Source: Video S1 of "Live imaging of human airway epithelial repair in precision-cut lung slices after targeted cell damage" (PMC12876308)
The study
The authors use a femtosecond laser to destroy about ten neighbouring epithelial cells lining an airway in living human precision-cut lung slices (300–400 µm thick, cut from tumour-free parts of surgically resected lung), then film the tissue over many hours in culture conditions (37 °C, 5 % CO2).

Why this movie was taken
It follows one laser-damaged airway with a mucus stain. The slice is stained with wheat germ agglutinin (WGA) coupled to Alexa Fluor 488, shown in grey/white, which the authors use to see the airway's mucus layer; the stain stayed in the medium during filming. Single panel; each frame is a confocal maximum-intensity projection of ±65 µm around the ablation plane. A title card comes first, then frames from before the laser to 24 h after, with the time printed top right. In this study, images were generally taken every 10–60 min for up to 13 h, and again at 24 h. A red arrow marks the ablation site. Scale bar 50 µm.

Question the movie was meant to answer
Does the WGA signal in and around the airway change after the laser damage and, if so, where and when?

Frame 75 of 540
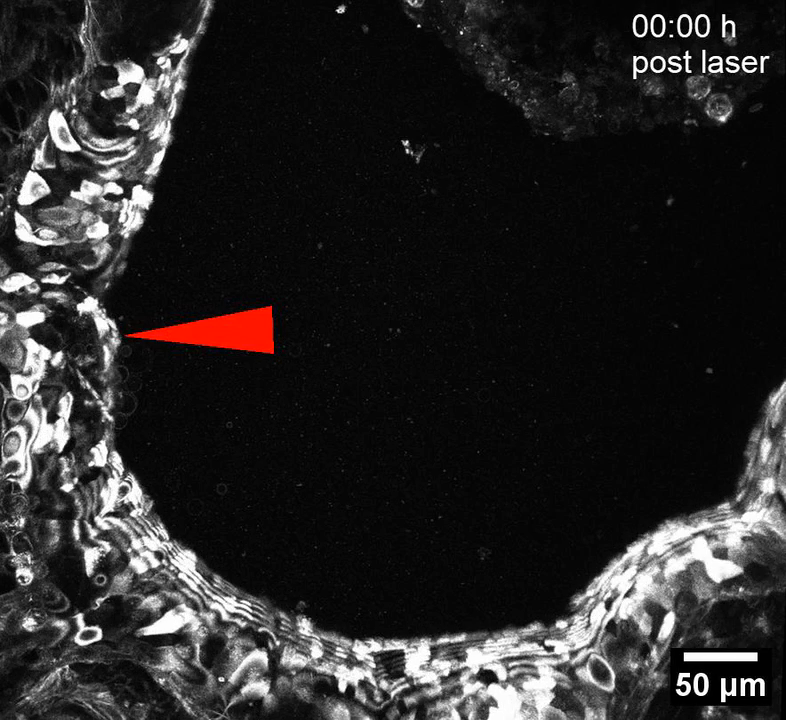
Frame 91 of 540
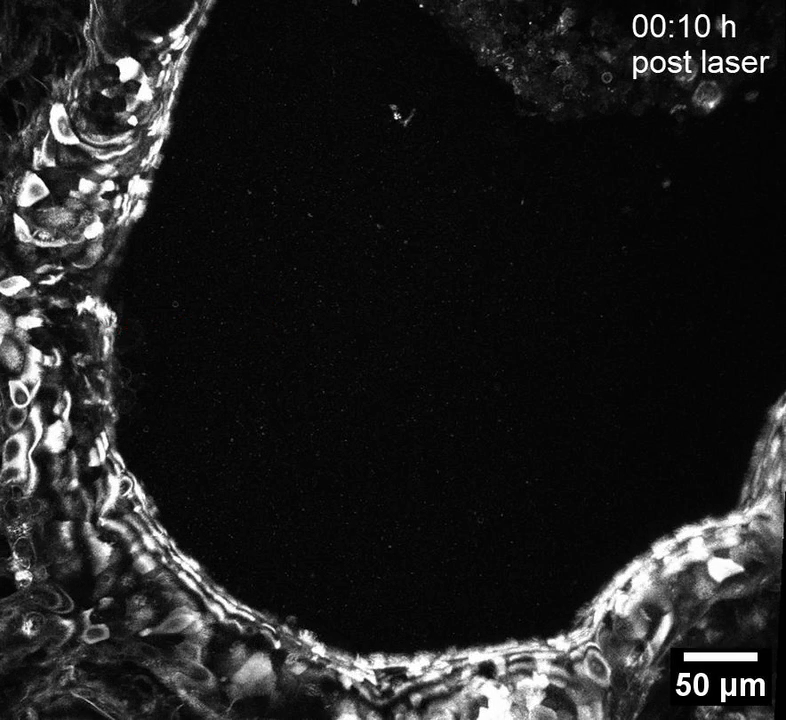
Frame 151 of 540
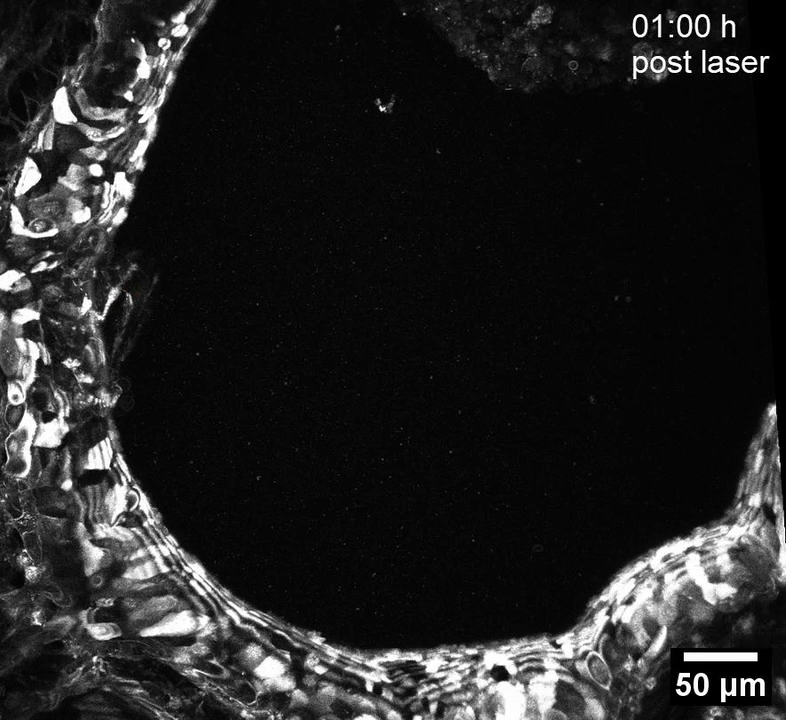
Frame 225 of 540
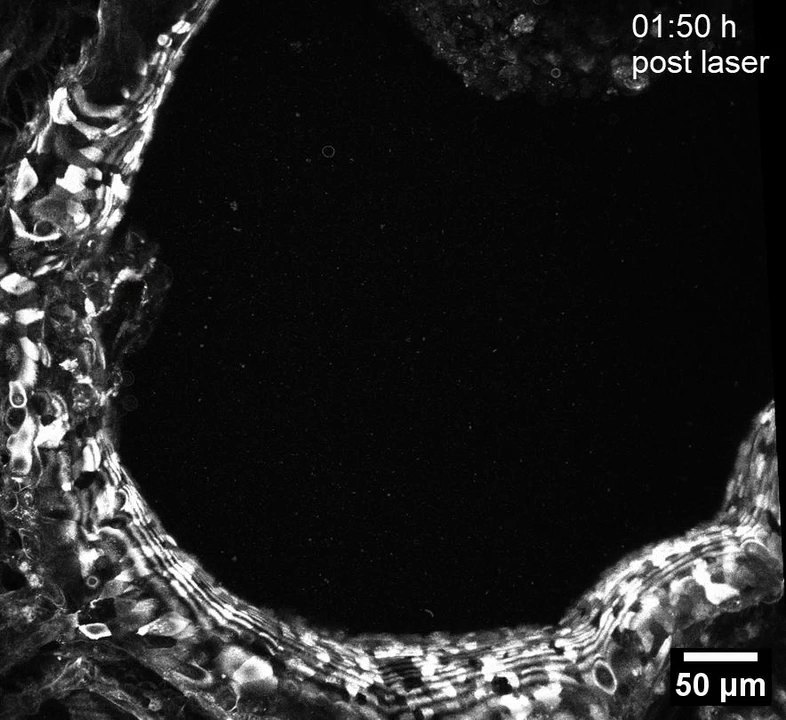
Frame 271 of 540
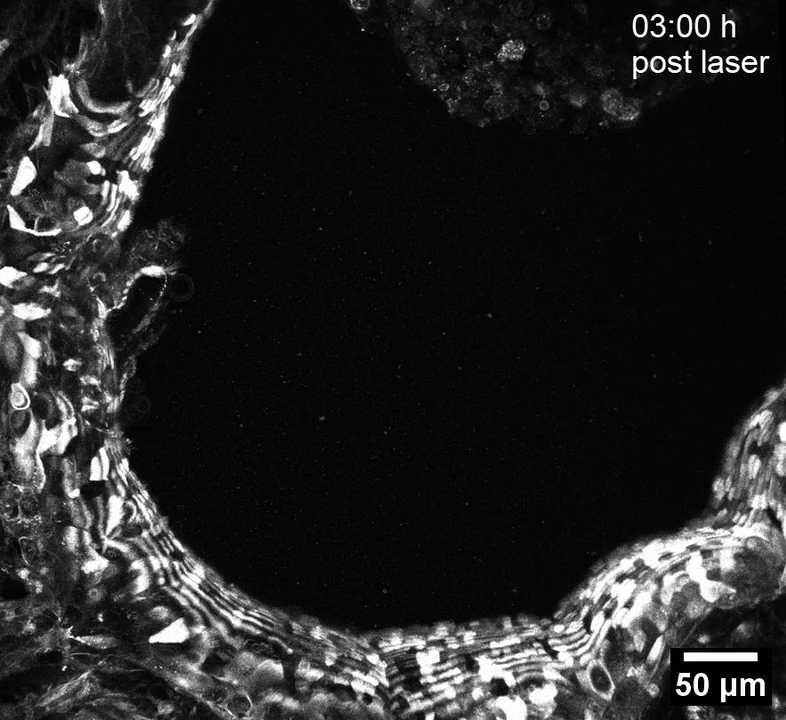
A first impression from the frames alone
A WGA-bright cell at the lower wound margin stays put for 13 h, so the lower edge does not visibly advance by moving this neighbour. Seen: the same bright striped cell, next to an unlabelled polygonal cell, can be followed from the laser pulse to 13 h. By eye it stays within about 5-10 µm of its starting place, no more than the local drift. Established: in many epithelia, including airway organoids, gaps close when intact neighbours move in. Inference: either this cell is dead or anchored and others crawl past or under it, or most closure comes from the upper edge, from basal cells or after 13 h. The cell is a built-in landmark that turns 'no clear advance' into a near-zero displacement for one marginal cell.

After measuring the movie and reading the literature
One airway cell below the wound stays put
One brightly stained airway cell just below a laser wound hardly moved for 13 hours, but it was probably not the cell right at the edge, and nuclei in what looks like the same airway show the damaged patch itself drawing back by 12 to 16 micrometres.

What could not be tested comes first: there are no original z-stacks and no viability dye, motion along the airway axis is largely hidden, and the striped cell cannot be placed on the separately registered nuclear movie.

In Video S1 the sloping airway wall is seen partly face-on. Bright and dark patches are best read as cell surfaces, and stripes as successive 4 µm planes (inference; step size in Methods).

The observation holds for 1 cell in 1 airway. A striped bright patch with a dark patch beneath it is present before the laser and recognisable in 30 of 30 stills to 13 h, but not at 24 h. Its centroid ends 6.6 µm farther from the wound than at 0 h. From 1 to 13 h it moves +6.8 µm, and 3 of 5 features beside or below it move +4.1 to +7.5 µm; the two with poor matches do not (-1.4 and -6.8). Two groups of wound-bed blobs shift 4.1 and 6.8 µm the other way. A synthetic 15 µm advance was recovered as 14.4 µm, so an in-plane advance would have been seen.

The wider reading is only partly supported. The cell did not advance, but it is probably not marginal: a weakly stained patch lies between it and the debris. In Video S2, which appears to follow the same airway, the lower limit of the damaged nuclei recedes. Measured at 5 late times against 4 landmarks, the median recession is 11.6 to 16.4 µm, with normal-looking nuclei directly below. One measurement weakens this: the damaged cluster as a whole shifts 5.5 to 13 µm the same way. Live neighbours pushing in would do that, but so would debris sliding or compacting, and gradual dye uptake can reveal nuclei already present. Migration is therefore not shown.

The simplest account is an intact cell about one row back, with the change beyond it (60 %). Rivals are sliding or shedding of debris with no live advance (22 %), a truly stalled edge (12 %), a dead or anchored cell (4 %) and an artefact (2 %).

The paper tracks neither this cell nor edge positions; it presumes spreading and migration without specifically investigating them. Figs. 1-4 and the graphical abstract were opened. The nearest earlier study opened, in organoids, reports more migration close to a ten-cell lesion and closure within 24 h. What is left is one still landmark cell and a caution against taking a bright cell for the wound edge.

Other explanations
(1) The damaged cluster slides, compacts or is shed, and dye uptake reveals nuclei already there; the live lower edge does not move. About 22 %. For: the cluster body moves with its edge; staining rises with time; debris enters the lumen. Against: normal-looking nuclei at 13 h occupy y about 380-397, where damaged nuclei were at 0 h; hidden resident nuclei remain possible.
(2) The live lower edge truly stalls and closure comes from the upper edge, basal cells or after 13 h. About 12 %. For: the striped cell and 3 neighbours do not move toward the wound; normal-looking nuclei are also seen under lifted debris at the upper end at 13 h (not counted). Against: the damage limit at the lower end recedes.
(3) The striped cell is dead or abnormally anchored. About 4 %. For: it does not advance; no viability dye. Against: unchanged shape and label, and similar stillness of 3 neighbours.
(4) Artefact of registration or mistaken identity. About 2 %. Against: other features in the same frames move differently, the bright/dark pair is found in 30 of 30 stills, and the synthetic shift is recovered.

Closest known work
PMC12876308 (source, opened): same airway and lesion; general movement near the wound, but no still landmark cell and no separate edges. PMC10514509 (opened, passages): nearest earlier study, same group, laser ablation of ten cells in mouse airway organoids; shedding into the lumen, invagination of surrounding cells within 1 h, gap closed within 24 h, more migration close to the lesion. Same lesion and nuclear tracking; differs in tissue and lacks a surface landmark. PMC8321853, PMC3544626, PMC9146422: search summaries only, not opened. Left as new: only the displacement of one surface cell beside a lesion in a human slice, and the measured recession of the damaged nuclei in one airway. Seven searches did not return this; they cover titles and abstracts only.

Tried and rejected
S1-S2 overlay: apparent shift about 75 px early, 48-60 px late, and different depths, so no nucleus could be assigned. Distant wall points as drift frame: tracks slid along repeated stripes, up to about 30 µm. Luminal-edge kymograph: corrupted by arrow and debris. First S2 edge measure: failed at 1, 8 and 10 h and used one landmark; replaced by a check, which has no failures at the times printed and gives smaller values (12-16 instead of 13-20 µm). Its absolute column in a check carries a constant offset; only differences from 0 h are used. Thresholded area rise 317 to about 560 px depends on brightness. Finding the cell at 24 h failed.

